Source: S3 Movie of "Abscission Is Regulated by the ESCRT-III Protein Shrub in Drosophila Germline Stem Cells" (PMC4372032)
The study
The authors examine Shrub, the fly homologue of the ESCRT-III protein CHMP4, in the female germline, and ask whether it plays a part in abscission, the final cut between sister cells, when germline stem cells (GSCs) divide.

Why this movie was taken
It tests for cytoplasmic exchange between germ cells. A living dissected ovary, mounted in oil, is filmed by confocal microscopy; the female is heterozygous for shrub (shrb G5/+). Germ cells express, under nanos-GAL4, Par-1-GFP, which labels the fusome (a germline organelle made of ER-derived vesicles), and tubulin tagged with photoactivatable GFP, which can diffuse. Both appear green. The authors chose a group of three cells: an anterior GSC joined by a linear fusome to two more posterior cells. A two-photon laser activated the tubulin in the GSC cytoplasm between the first and second time points. Single panel, 10 frames; the caption gives "Time frame: 10 sec", probably the interval between frames. No printed clock or scale bar.

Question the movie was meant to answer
After activation in the GSC, where is the tubulin signal found over time?

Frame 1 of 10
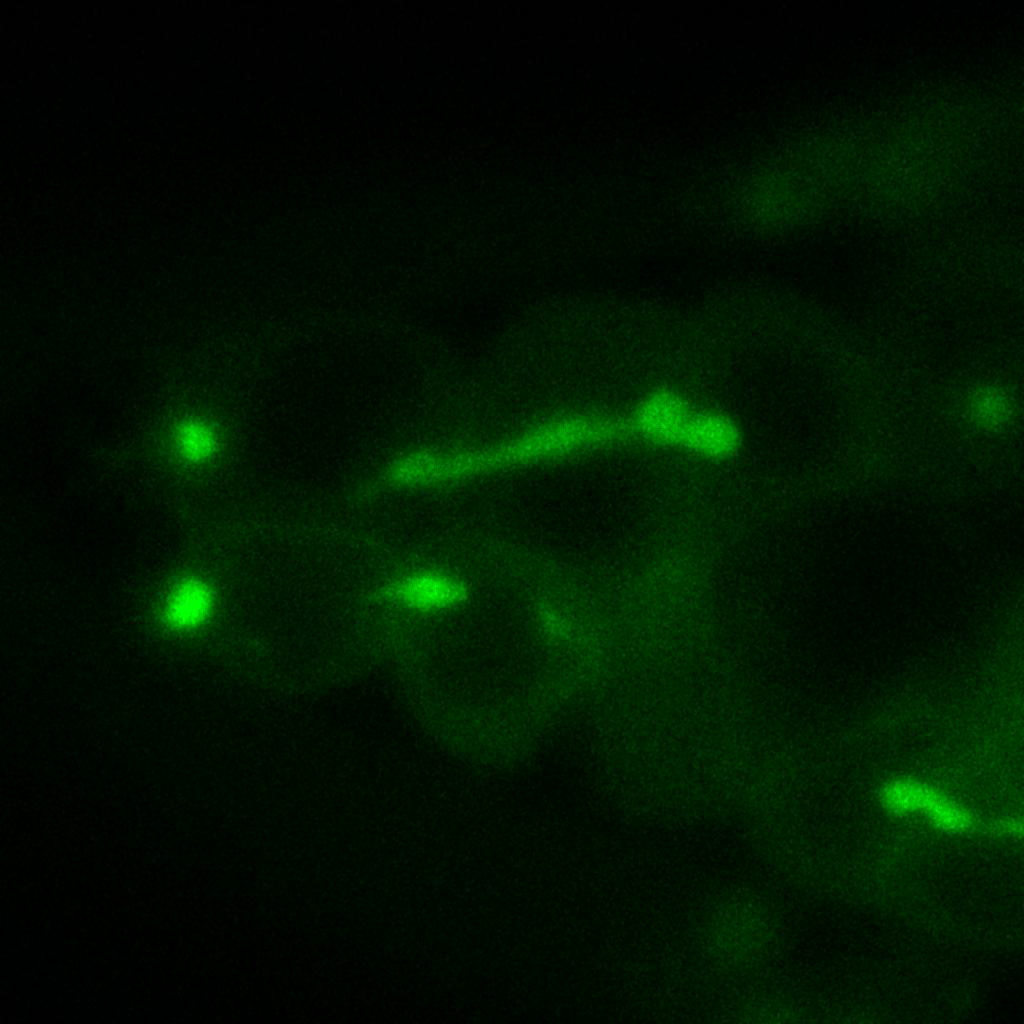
At the front of the germarium, GSCs sit against the somatic niche, and each division normally renews a stem cell and releases a daughter, the cystoblast. In wild type, abscission is delayed: mother and daughter stay joined through a fusome-filled bridge into the next cell cycle before ESCRT-III, including Shrub, completes the cut. Later cyst divisions stay incomplete, leaving stable ring canals threaded by fusome. With one shrub copy mutated, a GSC may fail to cut its daughter off and remain attached as it divides again.

Par-1-GFP marks a compact fusome body at the anterior pole of each of two neighbouring germ cells, the position expected of niche-facing GSCs. Behind the upper one, a long fusome runs from near the GSC's rear through a second cell to a swollen end beside a third nucleus, making this the likely chosen trio. The lower GSC has a shorter fusome plug at its border with the next cell.

A continuous fusome suggests connection but cannot prove that cytoplasm passes. Photoactivated tubulin will test that. For now it is still unactivated: the GSC cytoplasm is scarcely brighter than its dark nucleus, and the faint haze in other cells is a baseline, probably unbound Par-1-GFP and autofluorescence.

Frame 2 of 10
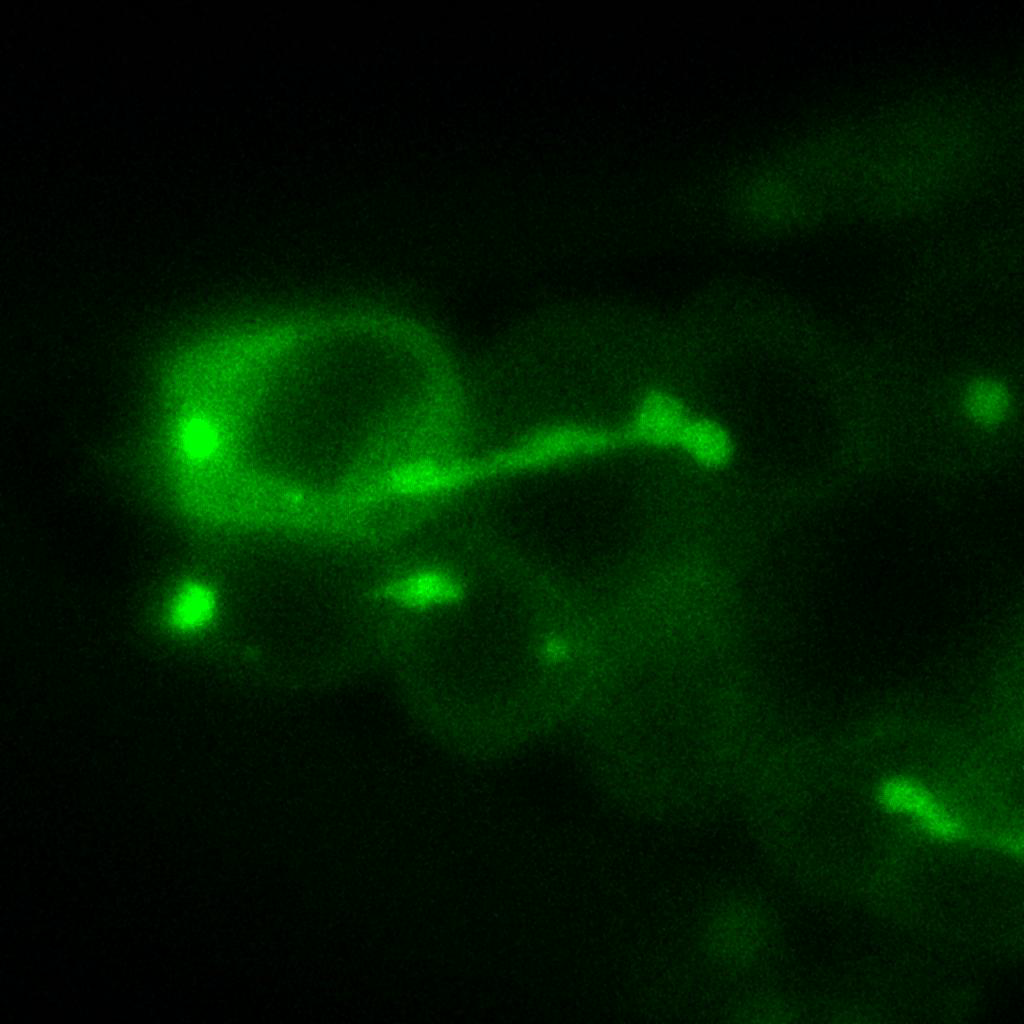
The upper GSC now carries the tracer: activated tubulin is throughout its cytoplasm, confirming it as the chosen cell. It is not yet even, being little more than half as bright behind the nucleus as at the niche-facing side. Tubulin has therefore spread around the nucleus within one interval, so much of it is mobile, but mixing is probably unfinished. Thinner cytoplasm at the rear could add to the difference. The nucleus stays much darker, as expected in interphase, when the nuclear envelope keeps tubulin out. Extra brightness at the anterior fusome body is probably tubulin around it added to Par-1-GFP.

The lit cytoplasm also outlines the cell: the front end of the long fusome lies inside the GSC and crosses its rear border into the second cell.

Beyond that border, the second and third cells remain near baseline, so no clear transfer has occurred yet. That does not mean the bridge is closed, since a narrow, fusome-filled channel would slow diffusion. The neighbouring GSC is also still dark, showing that activation was confined and providing an unlinked control.

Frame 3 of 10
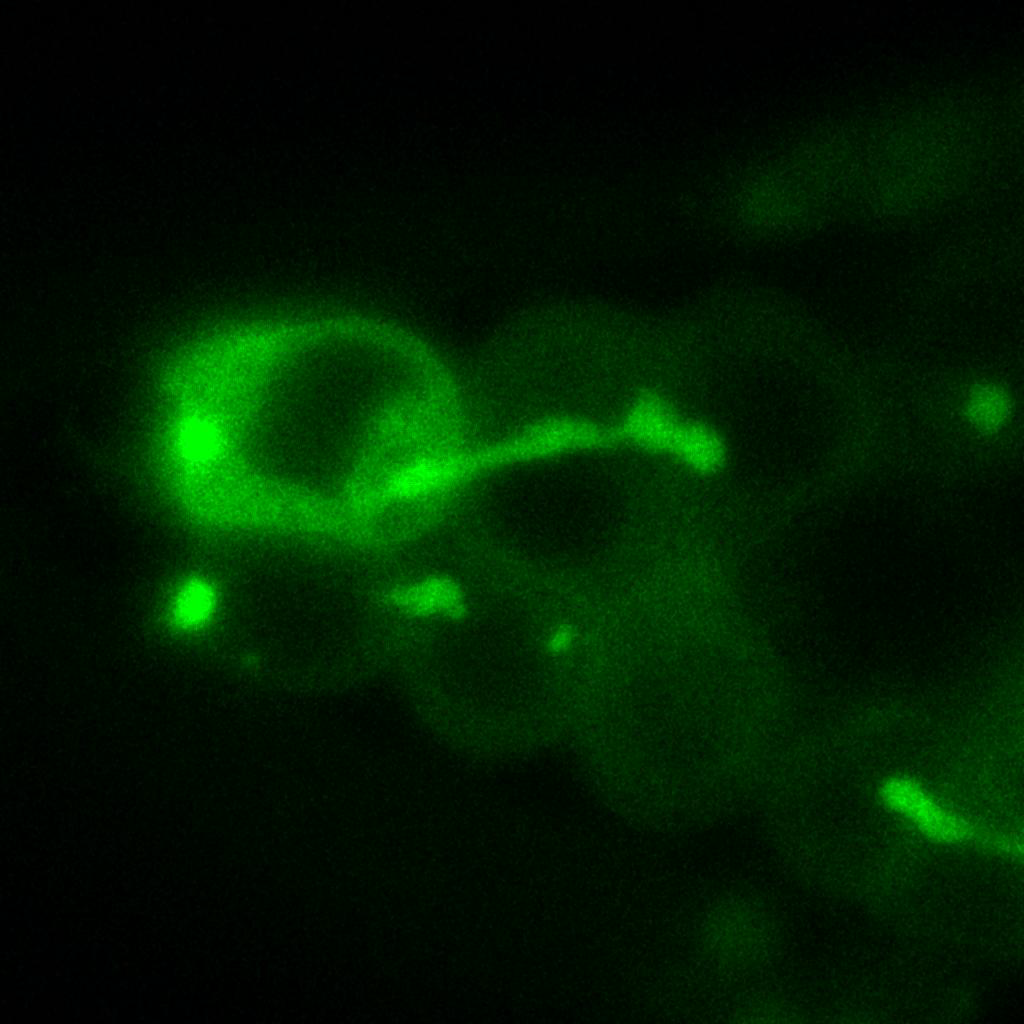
Tubulin has begun to cross from the GSC into the second cell. The second cell's cytoplasm brightens by roughly a third, both in the cap beside the fusome and in the region behind its nucleus, while the nucleus stays dark. The neighbouring GSC and the cells outside the trio barely change, so a general rise or stray light does not explain it. The plane has shifted slightly, as fusome pieces in other cells changed shape, but a focal change would not favour the fusome-linked cell on both sides of its nucleus.

Within the GSC, mixing continues: the cytoplasm behind the nucleus, around the front end of the long fusome, rises by about half and reaches roughly three-quarters of the niche-facing level. The niche-facing side also rises, perhaps because activated tubulin is spreading in from above or below the plane. This loads the GSC's side of the bridge, from which tubulin crosses.

A steep drop remains at the GSC's rear border, meaning that exchange between cells is much slower than mixing inside one. The third cell is still near baseline.

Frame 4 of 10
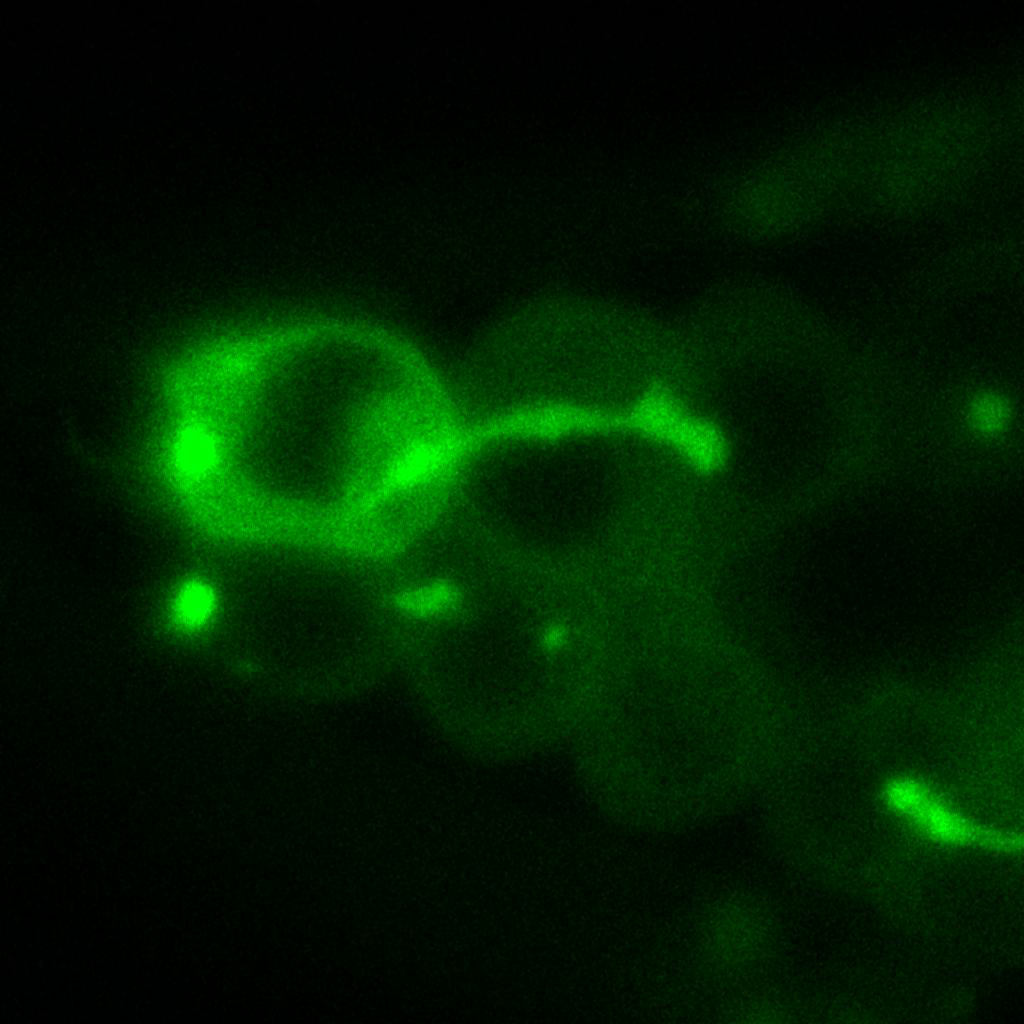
Tubulin keeps passing from the GSC into the second cell. The second cell's cytoplasm brightens again by about a sixth, in the cap on the far side of the fusome and behind its nucleus, while its nucleus stays much darker, as expected for tubulin entering the cytoplasm. Cells outside the trio show no such gain. The neighbouring GSC's rim is marginally brighter, probably glow from the lit cell or a small shift, but far too little to match. This supports the previous note's reading of transfer.

The GSC is still gaining at its rear, now approaching the niche-facing level, so the tracer is nearly mixed within the cell. Its rear cytoplasm tapers to a point where the fusome leaves it, marking the likely bridge. The sharp drop across this border remains, consistent with slow diffusion through a narrow, fusome-filled channel.

The third cell's cytoplasm is only just above its starting level. A delay is expected, because tubulin must enter the second cell and cross another bridge to reach it.

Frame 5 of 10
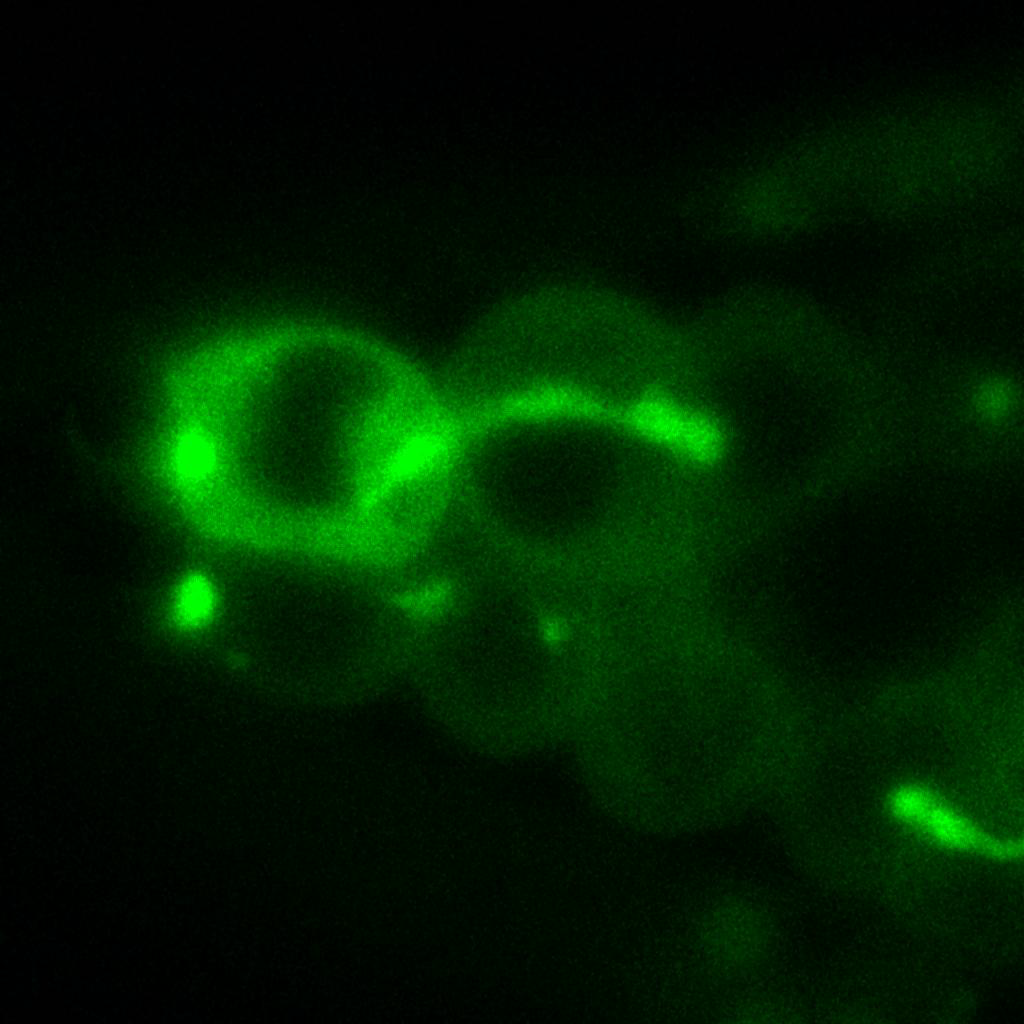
The second cell continues to fill from the GSC. Its cytoplasm rises again in the cap and around the far side of the nucleus, which stands out as a sharper dark hole; its gain since activation is now nearly a quarter of the GSC's. A rise throughout the cytoplasm that spares the nucleus fits soluble tubulin spreading quickly once inside, with the bridge as the slow step. The GSC's niche-facing side has dimmed while its rear has risen to match it, so the tracer is now well mixed within the source cell.

The third cell's cytoplasm is also edging up, most clearly along its upper rim, while cells outside the trio stay level. This is probably the first tubulin arriving through the second cell, though the step is small.

The neighbouring GSC stays dark, which argues against general brightening. The focal plane has moved a little: the fusome is fainter where it leaves the GSC, and the neighbour's plug has dimmed. Faintness at the GSC border therefore should not be read as the fusome being cut.

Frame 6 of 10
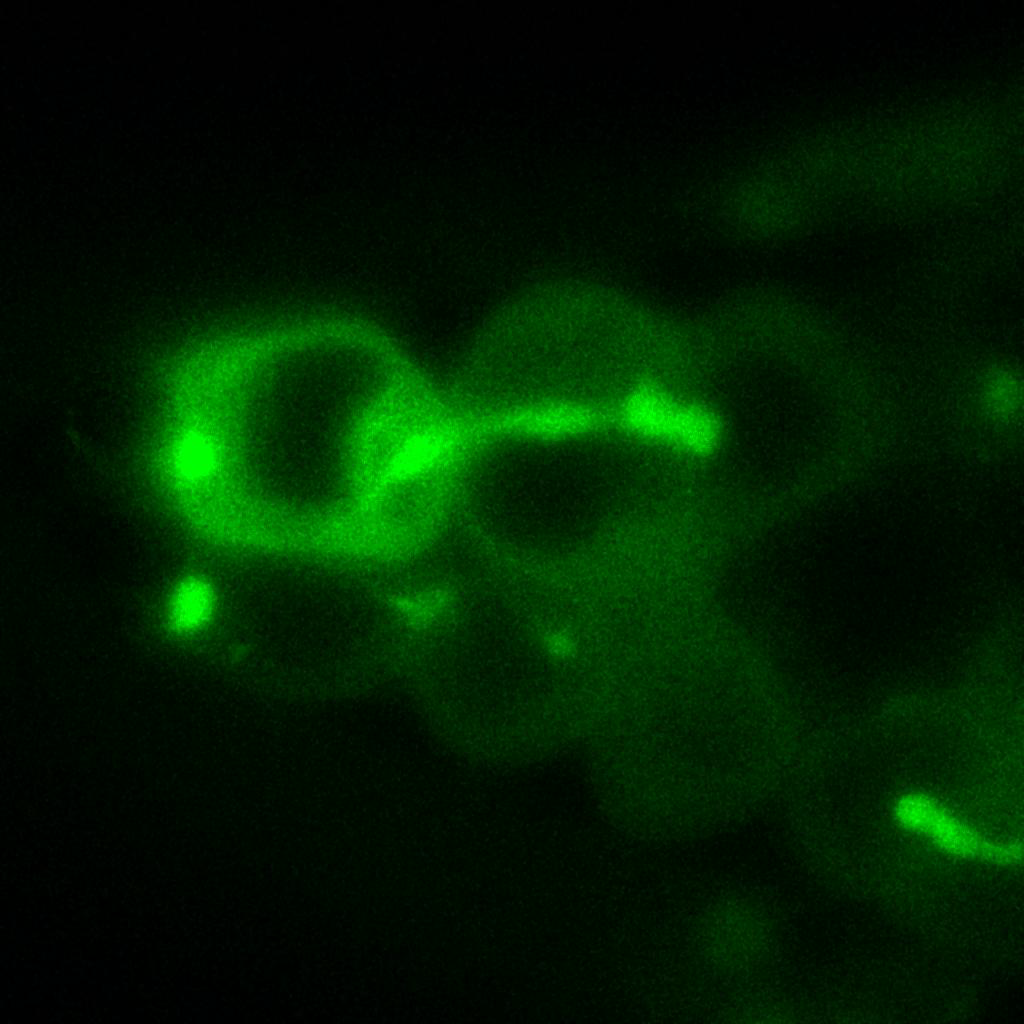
Tubulin is now reaching the third cell. Its cytoplasm shows as a rim around its dark nucleus, about two-fifths brighter than before activation, and it has climbed over successive frames while cells outside the trio have stayed level. A focal shift would not give such a steady, selective rise, so passage through the second cell is the better explanation.

The second cell is again brighter, both in the cap beside the fusome and in the broad region behind its nucleus, while the nucleus stays much darker. The neighbouring GSC, pressed against the source with no fusome seen joining them, remains dark, so light spreading from the bright cell is not a sufficient explanation. The GSC is slightly dimmer at its niche-facing side, but mixing, bleaching or focus could do that as easily as export.

The fusome lies straighter and is again clearly continuous across the GSC's rear border, supporting the earlier view that its faintness there was a focal effect rather than a cut.

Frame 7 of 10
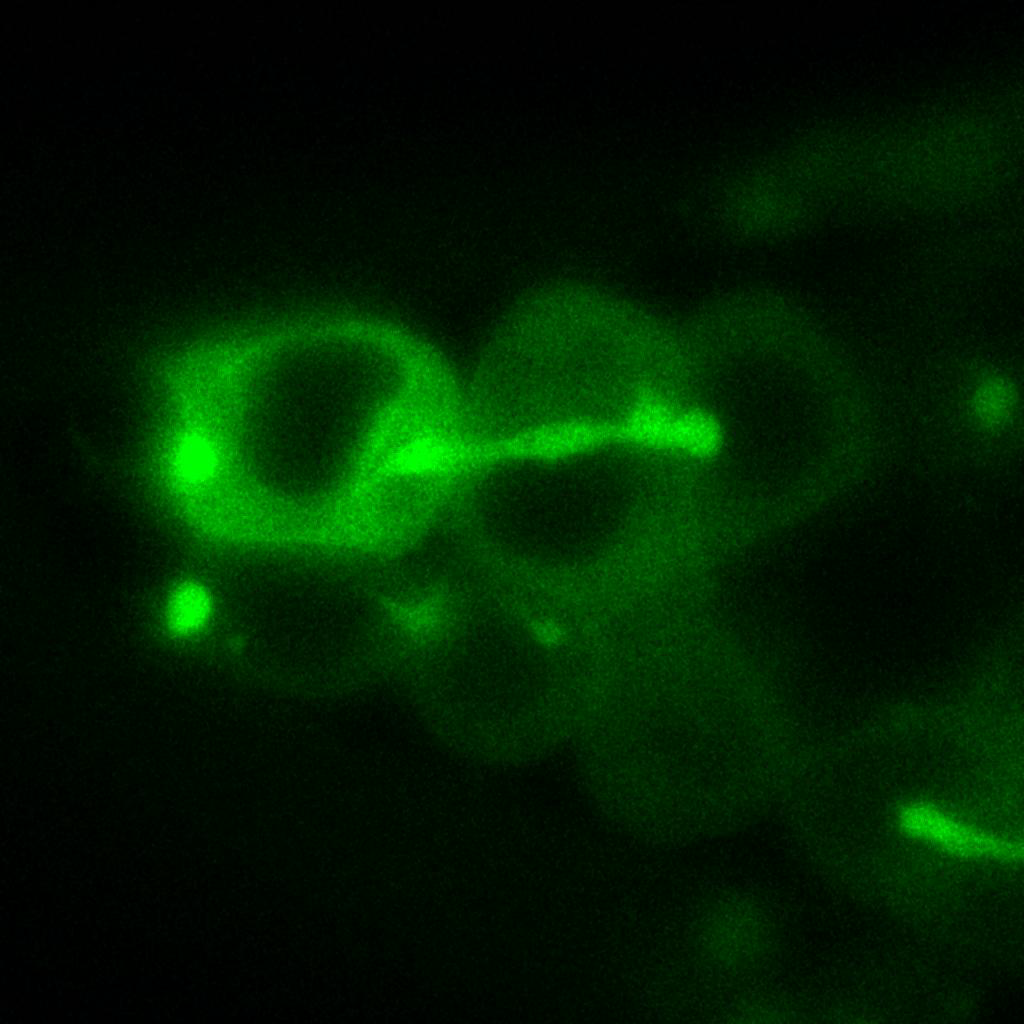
The second cell goes on gaining tubulin at much the same pace as before. Its cytoplasm forms a clearer ring around the dark nucleus, and the cap and the region behind the nucleus are similar in brightness, having gained about a third as much as the GSC. This evenness again suggests that tubulin mixes quickly once inside the cell, leaving passage through the bridge as the slow step. The GSC remains about twice as bright, so the two cells are still far from equalised.

The third cell's rim is brighter again, including on the side away from the fusome. The rise is now spread around the nucleus, as expected for tubulin flowing on through the second cell and mixing in the third. The unlinked neighbouring GSC stays dark.

The GSC's rear border is rounder and its fusome crosses at a different angle, while fusome pieces outside the trio have also moved. Tissue drift or refocusing therefore probably explains these shape changes; the fusome remains continuous, with no sign of a cut.

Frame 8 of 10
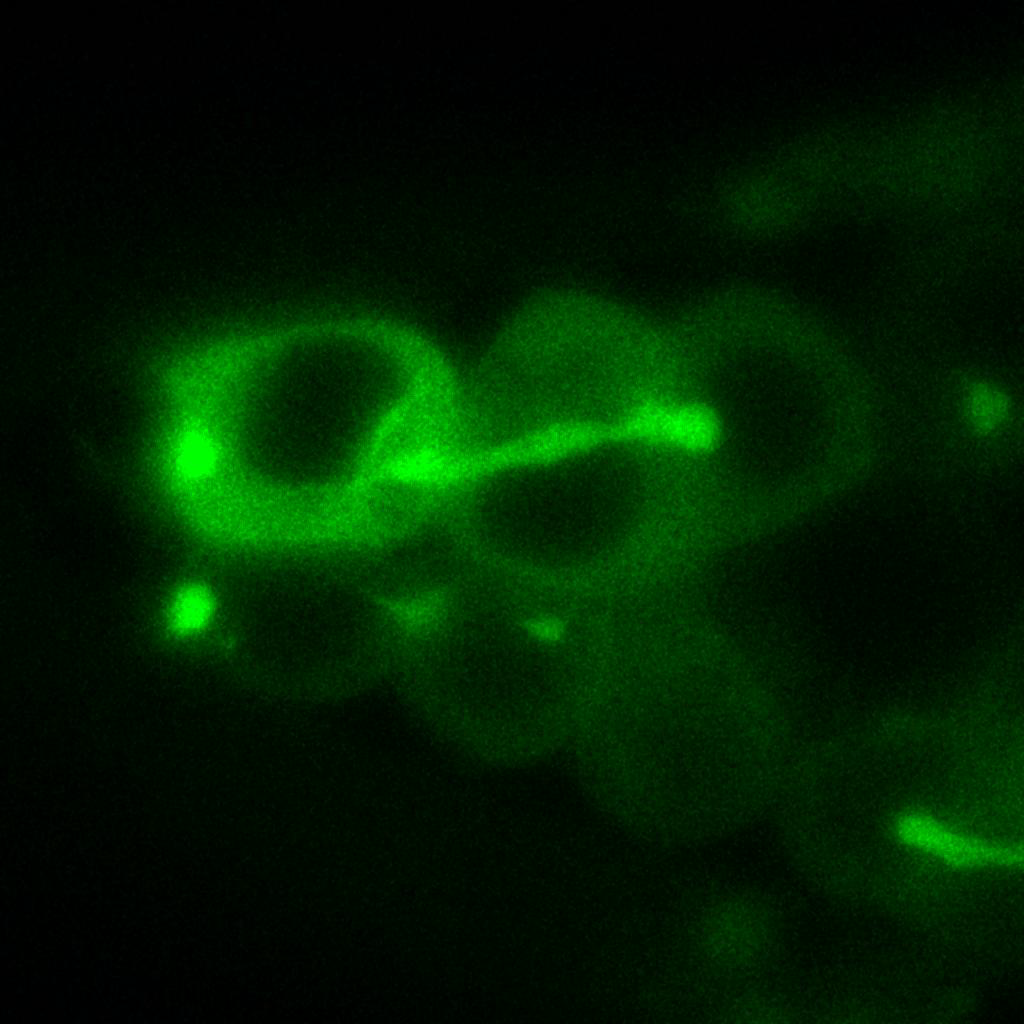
Tubulin continues to be shared along the trio. The second cell brightens again in the cap and behind its nucleus, its gain reaching about two-fifths of the GSC's, and its nucleus stays much darker. The third cell rises too and is now traceable as a ring around most of its dark nucleus. The lagging, weaker rise in the third cell, with a stepwise drop from GSC to second to third, fits diffusion through two narrow bridges in series. The neighbouring GSC, touching the source but not linked to it, remains dark.

The fusome crosses the GSC's rear border as an unbroken strand, supporting the view that its earlier faintness was a matter of focus. The GSC's cytoplasm on the lower side of that strand has shrunk and dimmed, but the fusome has tilted too, so a shifted plane explains this better than tubulin draining out.

